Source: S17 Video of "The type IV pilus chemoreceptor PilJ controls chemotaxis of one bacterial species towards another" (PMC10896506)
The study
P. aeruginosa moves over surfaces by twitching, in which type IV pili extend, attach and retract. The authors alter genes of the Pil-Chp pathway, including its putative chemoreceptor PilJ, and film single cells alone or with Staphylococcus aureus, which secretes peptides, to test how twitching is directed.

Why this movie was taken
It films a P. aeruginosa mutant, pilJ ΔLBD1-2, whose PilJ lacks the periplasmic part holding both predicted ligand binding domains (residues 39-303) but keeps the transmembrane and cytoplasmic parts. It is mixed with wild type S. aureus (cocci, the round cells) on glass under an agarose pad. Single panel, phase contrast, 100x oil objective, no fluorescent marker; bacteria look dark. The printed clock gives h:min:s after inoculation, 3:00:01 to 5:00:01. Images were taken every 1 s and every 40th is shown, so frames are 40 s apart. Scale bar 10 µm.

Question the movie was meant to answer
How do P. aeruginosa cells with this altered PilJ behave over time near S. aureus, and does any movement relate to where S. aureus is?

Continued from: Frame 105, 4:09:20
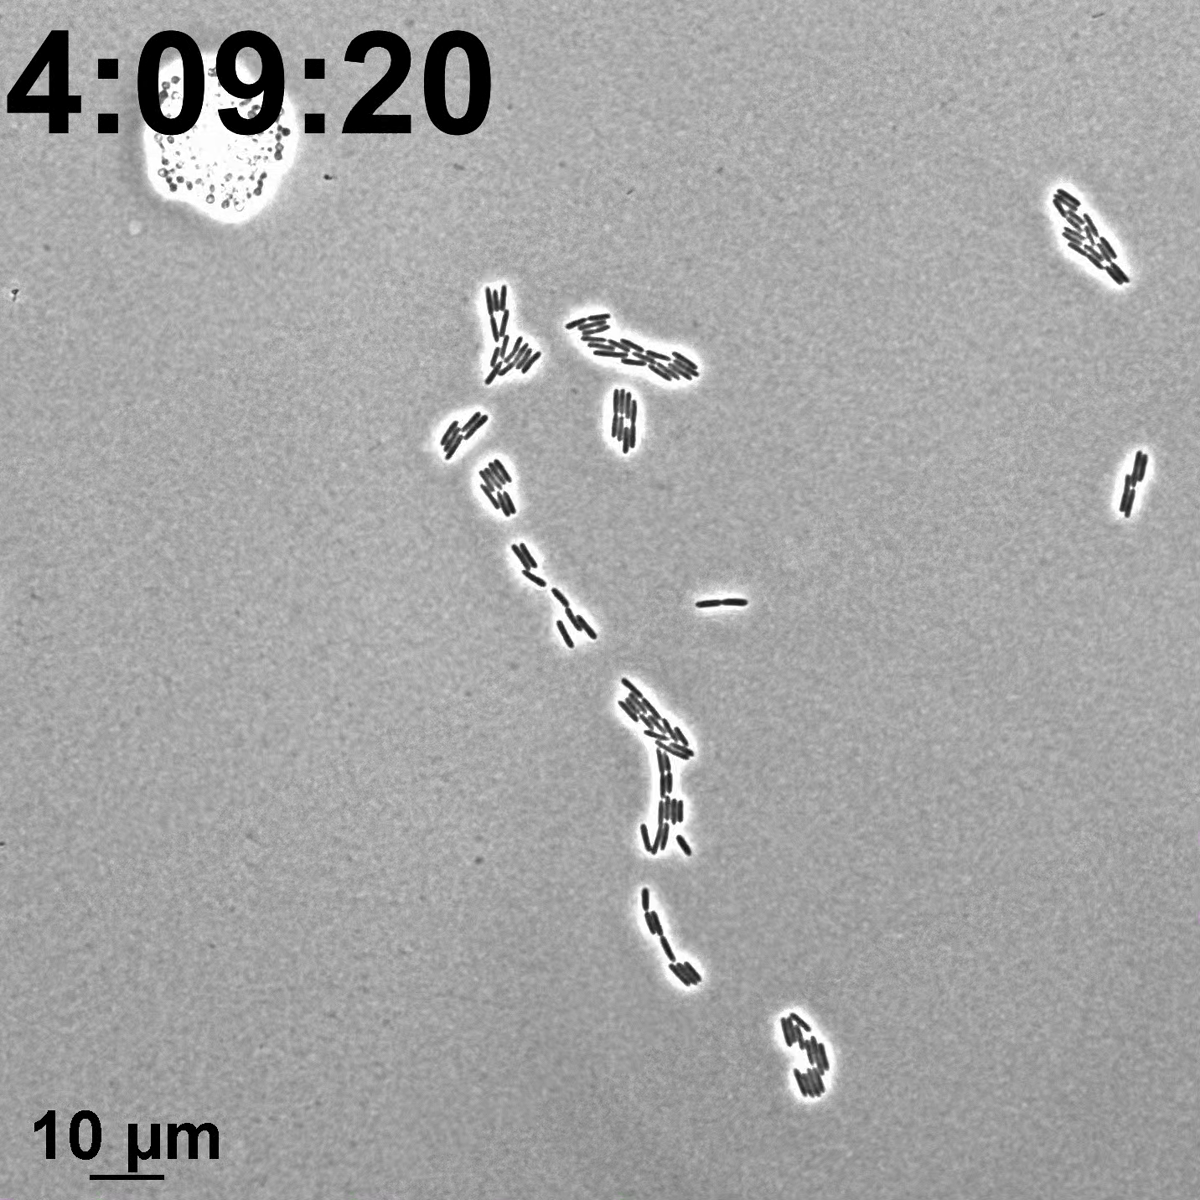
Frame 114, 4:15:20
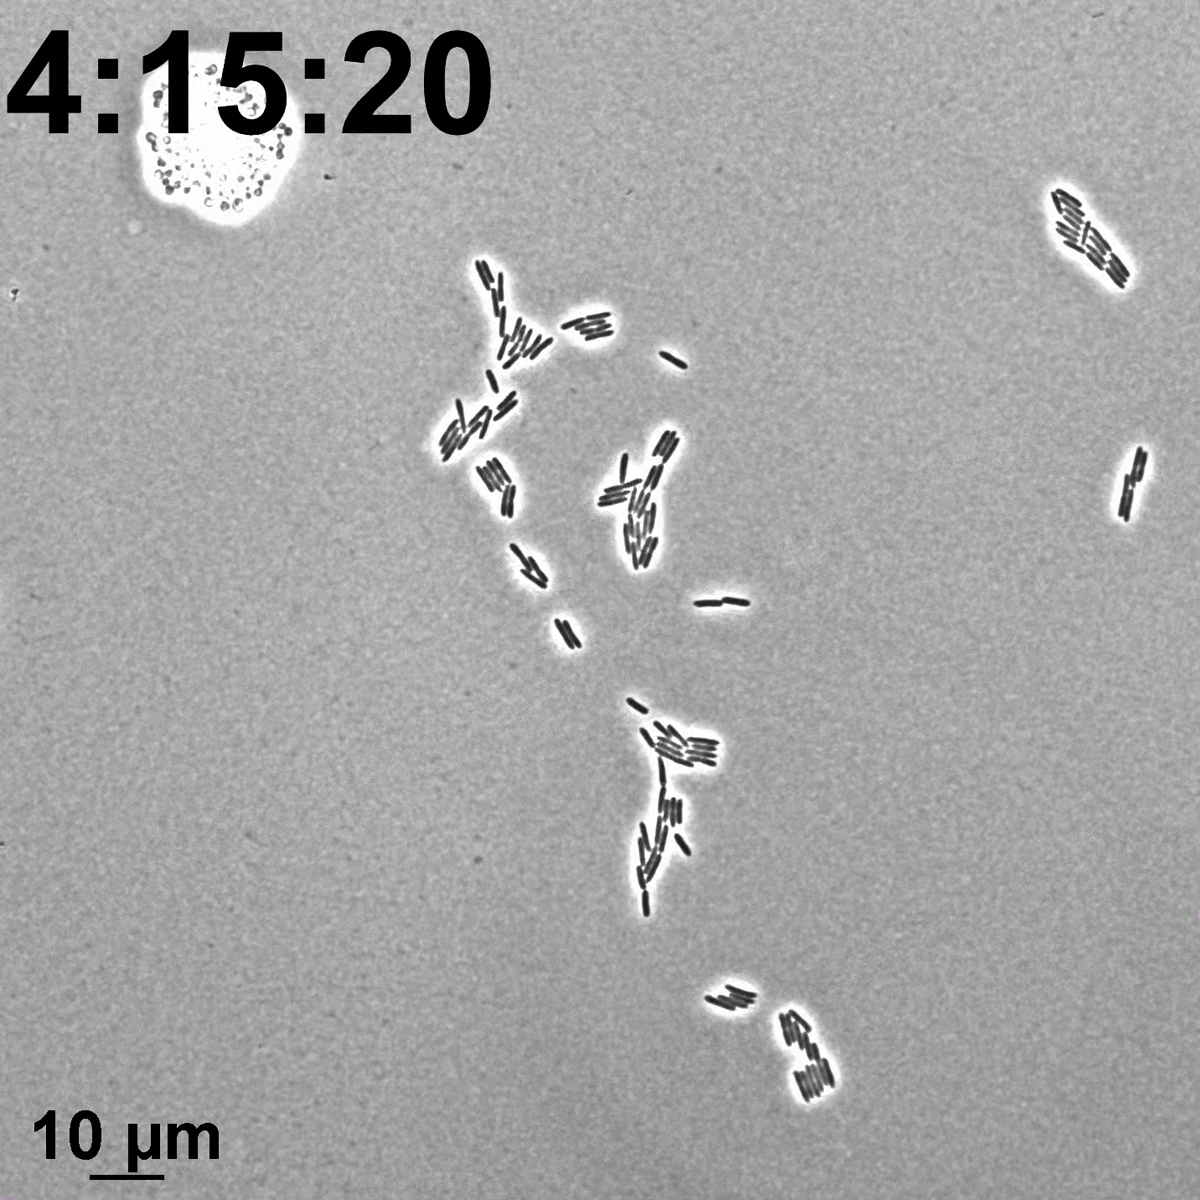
The mutant's most mobile rods again travel away from *S. aureus*, this time after two separate groups join. The curving packet meets the detached sideways-moving head by 4:10:40. Together they turn sharply and twitch about 20 µm at roughly 0.1 µm/s, opening the gap to the cocci. The merged raft drops a small packet and a lone rod, and by 4:15:20 meets a rod the packet had shed earlier. Contact therefore seems to redirect movement, probably by reshuffling which pili pull, more clearly than distance from the cocci does.

The arm facing the colony advances only about 4 µm, mostly between 4:12 and 4:13:20, then stops nearly 30 µm short. Some rods behind it shift along the chain toward the cocci, but that is also toward neighbours, and the chain briefly stretches back. Farther away, the group that left the rear cluster splits: its front nears the distant block while its tail rejoins the cluster. These opposite moves fit local pilus pulling and adhesion better than a shared attractant.

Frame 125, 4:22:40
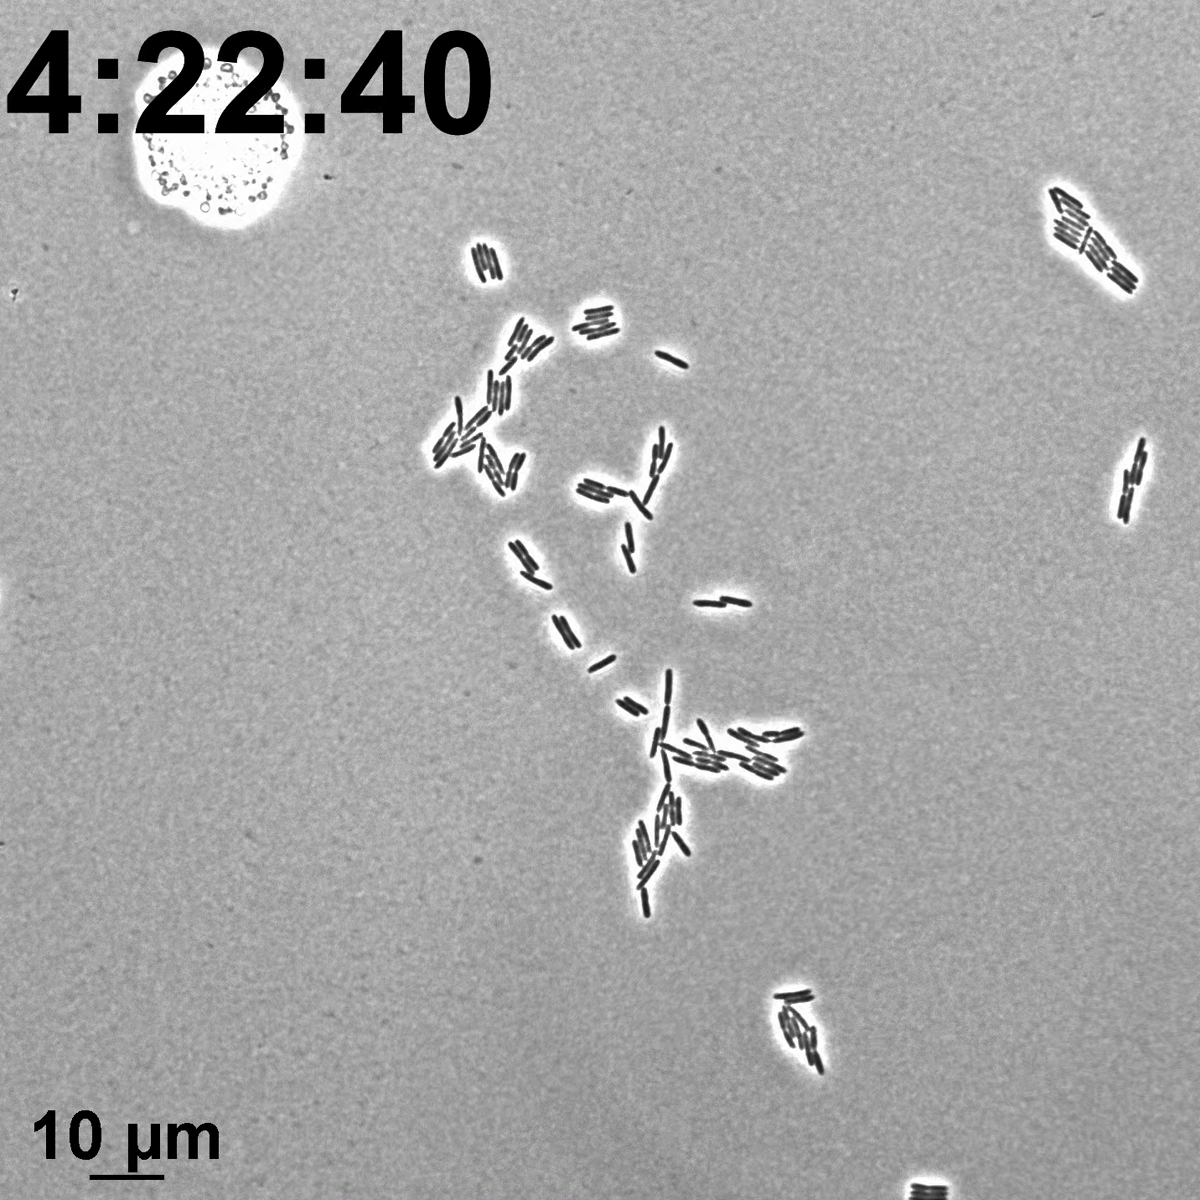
The mutant's most active pilus-driven movement again increases its distance from *S. aureus*. The raft formed by the earlier merger draws out into a column by 4:16:40, and most of it breaks off by 4:18. Its head twitches at roughly 0.13 µm/s, then slows as it meets the rear cluster by about 4:20. The joined cluster spreads sideways, and about two rods from the column's tail move several micrometres back, so neighbours under the same conditions can again pull opposite ways.

Farther out, the front packet joins the distant block by 4:18:40. A handful of rods at the block's far end then pull away, covering about 6 µm by 4:20 and about 15 µm by 4:20:40, at up to roughly 0.2 µm/s, before slowing at the field edge. Contact preceding departure again suggests mechanical redirection, though timing alone cannot prove it.

Nearest the cocci, the arm's four tip rods become isolated as those behind withdraw into the chain. They realign side by side but gain almost no ground. Being closest to any peptide source has not triggered an approach.

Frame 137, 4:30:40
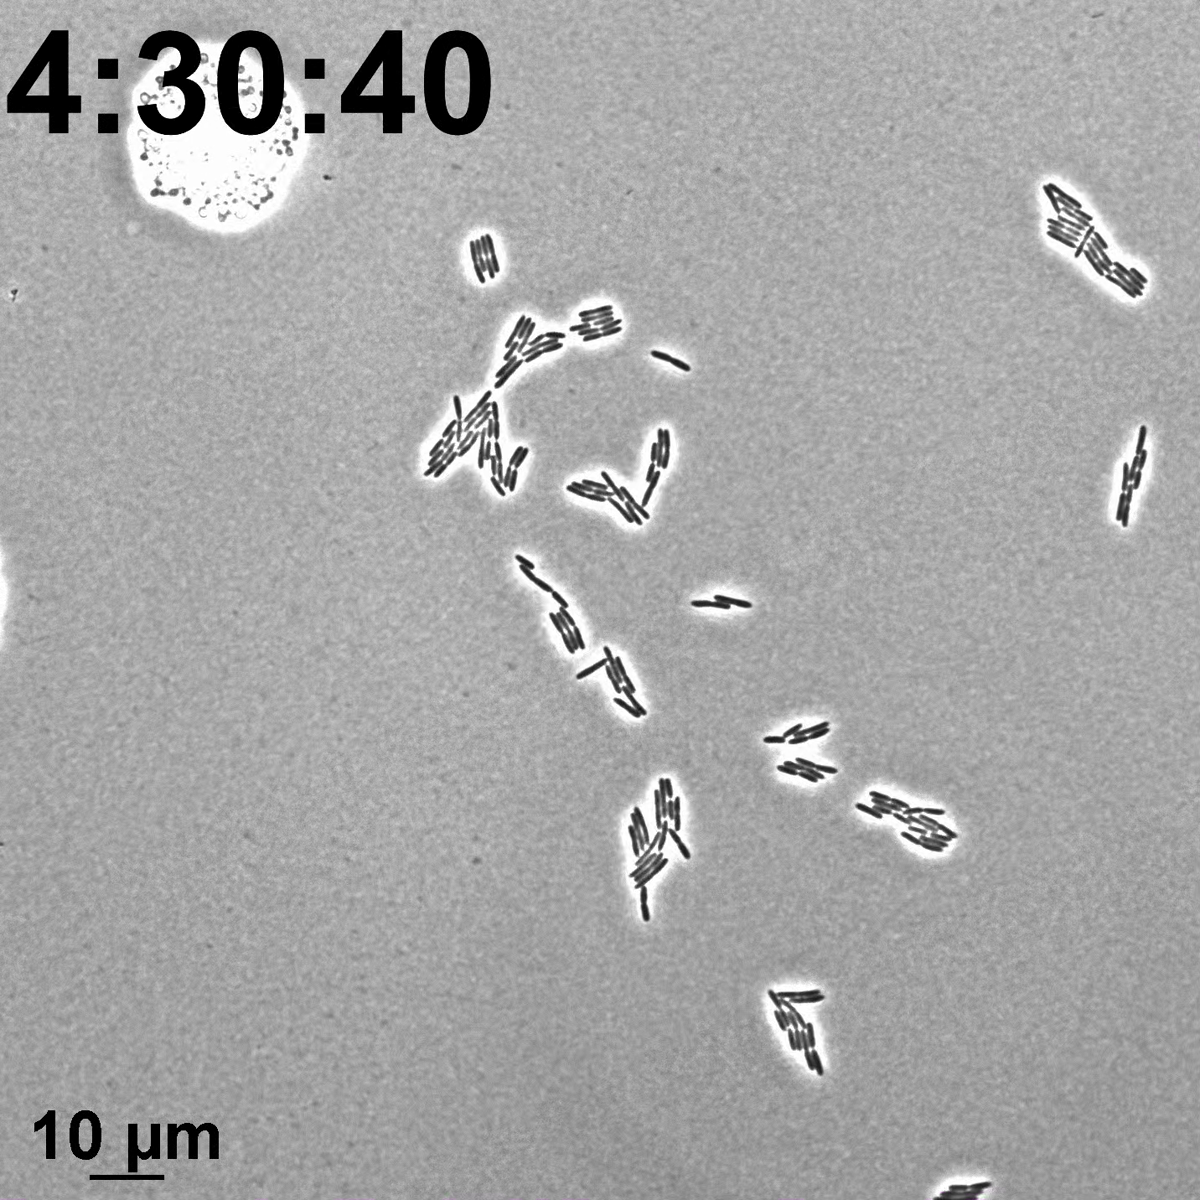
The mutant's twitching again runs in opposite directions at once. The rear cluster's side arm detaches by 4:26:40 and carries its head about 25 µm farther from *S. aureus*, at up to roughly 0.1 µm/s, before slowing after 4:29. It sheds two small packets on the way, probably where pilus pulling or adhesion beats cell-cell cohesion.

Several rods from the same cluster go the other way. They withdraw from the extended column, then twitch roughly 10 µm toward the cocci between 4:26:40 and 4:29:20, joining the waiting pair. A separate pair joins the V-shaped group by 4:25:20, also closing some distance. Both moves end at neighbours, so contact or a shared track explains them as well as attraction does.

Nearer the cocci, rods in the chain's linking packet slide back into the rear raft, while the four-rod tip mainly grows. A halo enlarging at the field edge may be another colony of unknown identity, so *S. aureus* peptides might not come from one place.

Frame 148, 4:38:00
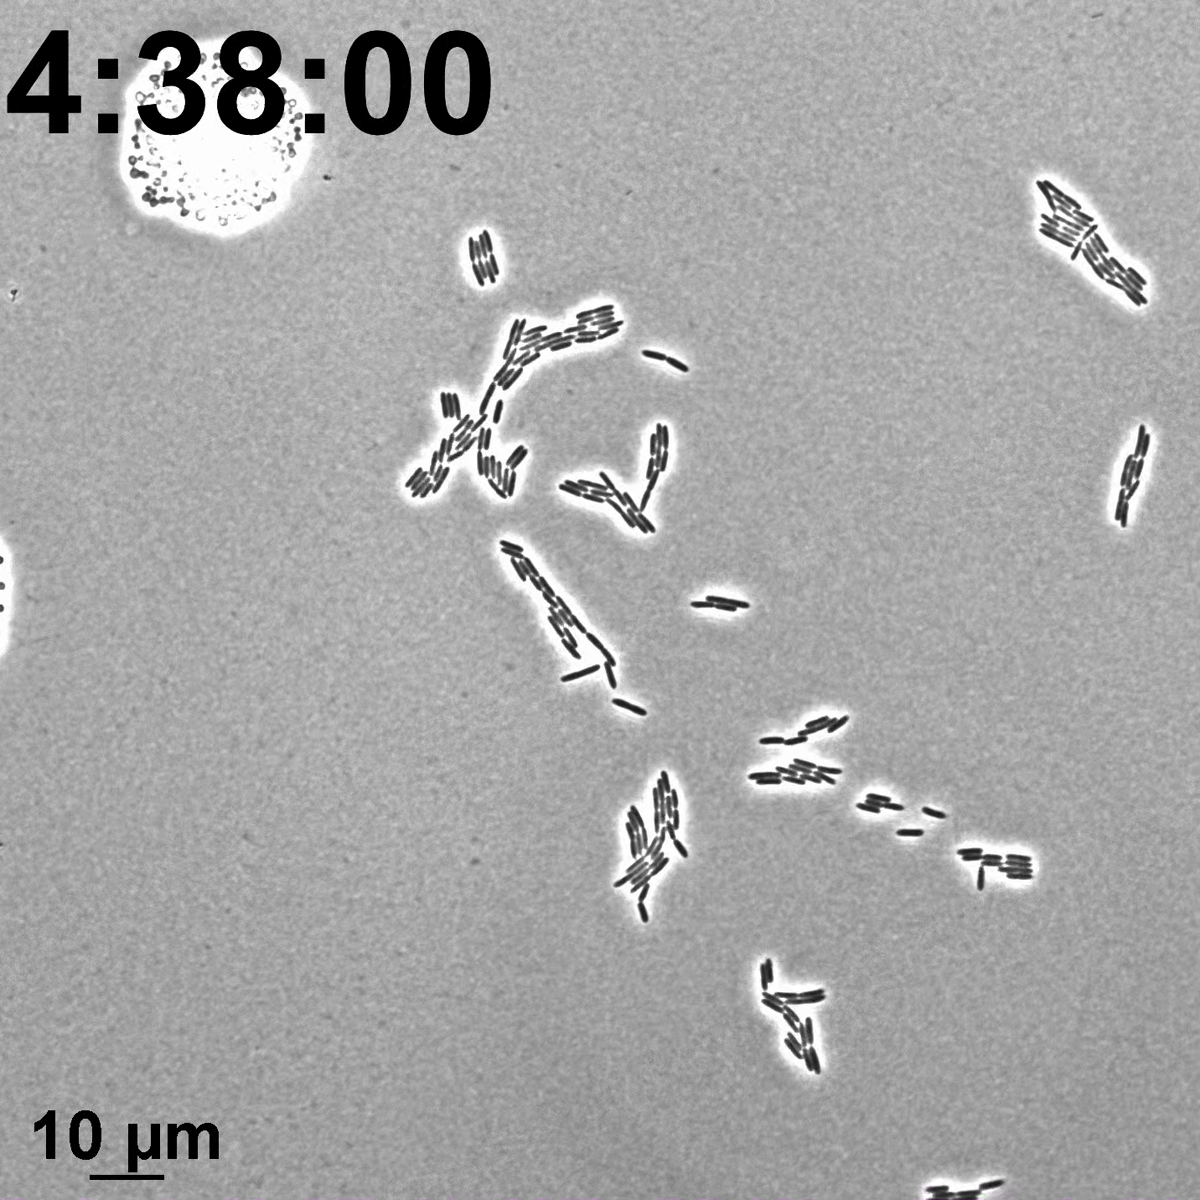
The mutant's rods again pull in opposite directions within one group. After 4:33:20 the raft farthest along the departing path stretches and breaks. Its front gains about 10 µm away from the main *S. aureus* colony at only about 0.04 µm/s, while some tail rods stream back to swell the packet behind, leaving a few stragglers between. This slower pace probably reflects fewer pili pulling together.

The pair and the packets behind it close up into one column by 4:34:40, as rods shift several micrometres toward the cocci and fill gaps, but the leading tip advances only about 2–3 µm. Following neighbours or an existing track could explain that. In the chain nearest the cocci, rods slide from the rear raft into the linking section, then the link thins as the raft's far end extends the other way. The four-rod tip stays put.

Round cells now show in the edge halo, so it is probably a second *S. aureus* colony. Distance from the first alone is therefore an incomplete test of attraction.

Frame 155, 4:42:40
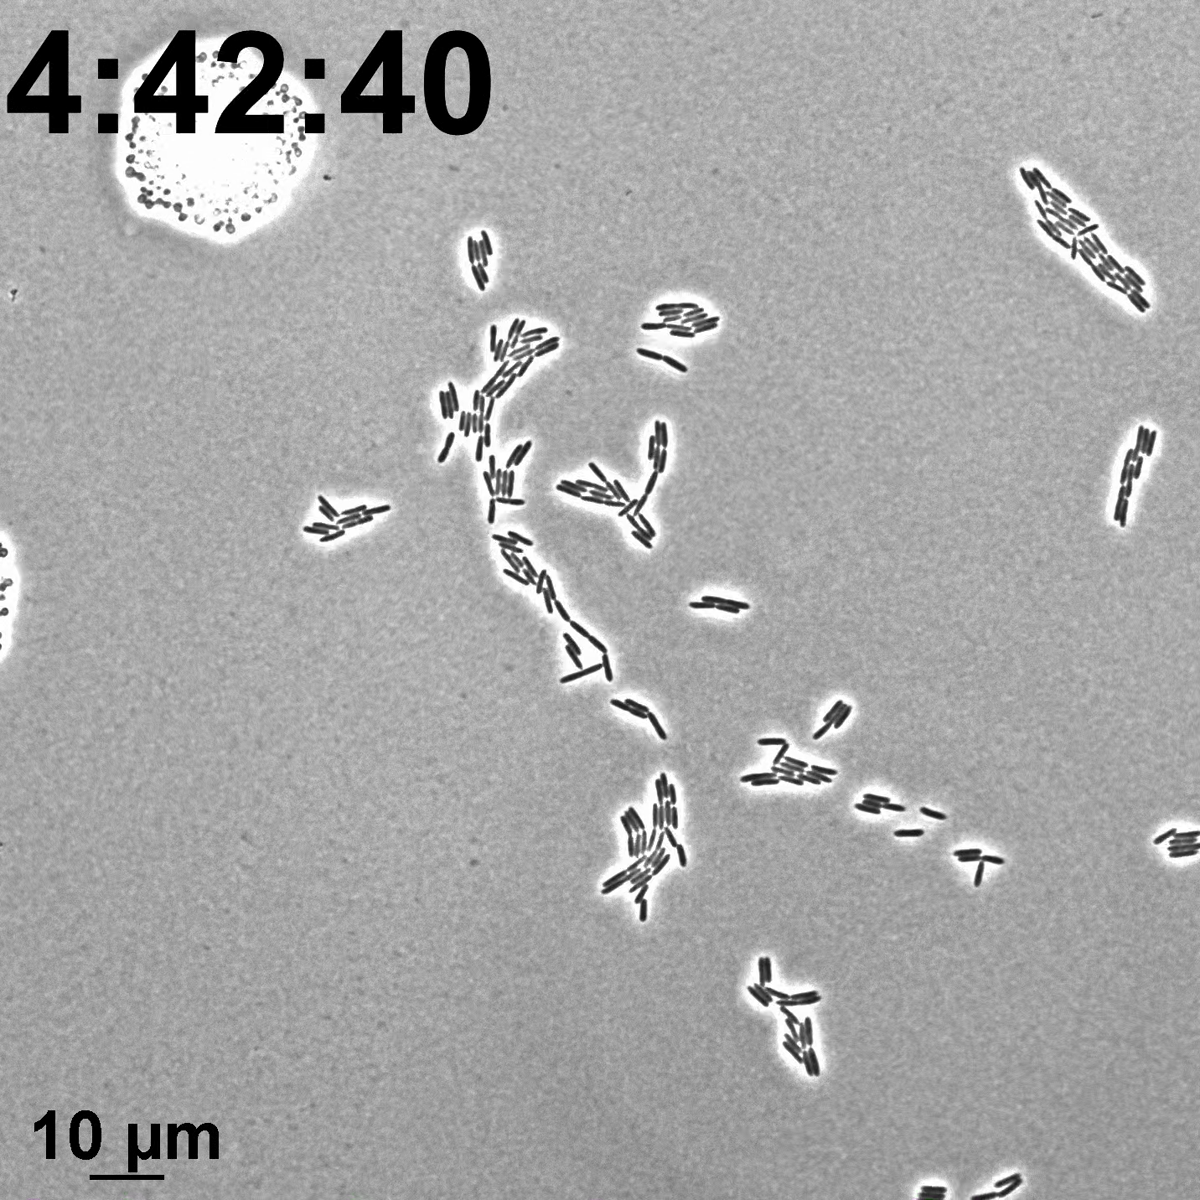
The chain nearest *S. aureus* is pulled apart at both ends, again without agreeing on a direction. The rear raft's outer end necks by about 4:40 and is free by 4:41:20, and this packet twitches about 12 µm in all, at roughly 0.07 µm/s, before its rods splay. It gains nothing on the main colony but closes on the edge colony, stopping about 40 µm short. That is a weak hint of attraction, undercut by the chain's opposite end, which also detaches by 4:41:20 and moves about 12 µm away from both colonies, stopping beside a resting pair. Rods left between shift toward the comb-like group and nearly bridge to the column behind. In the isolated tip packet, rods slide past one another without advancing on the cocci.

The farthest packet sheds three rods by about 4:40, then twitches at about 0.1 µm/s to the field edge. Its speeding up while losing rods weakens my earlier guess that too few pili slowed it; adhesion to trailing rods was probably the drag.

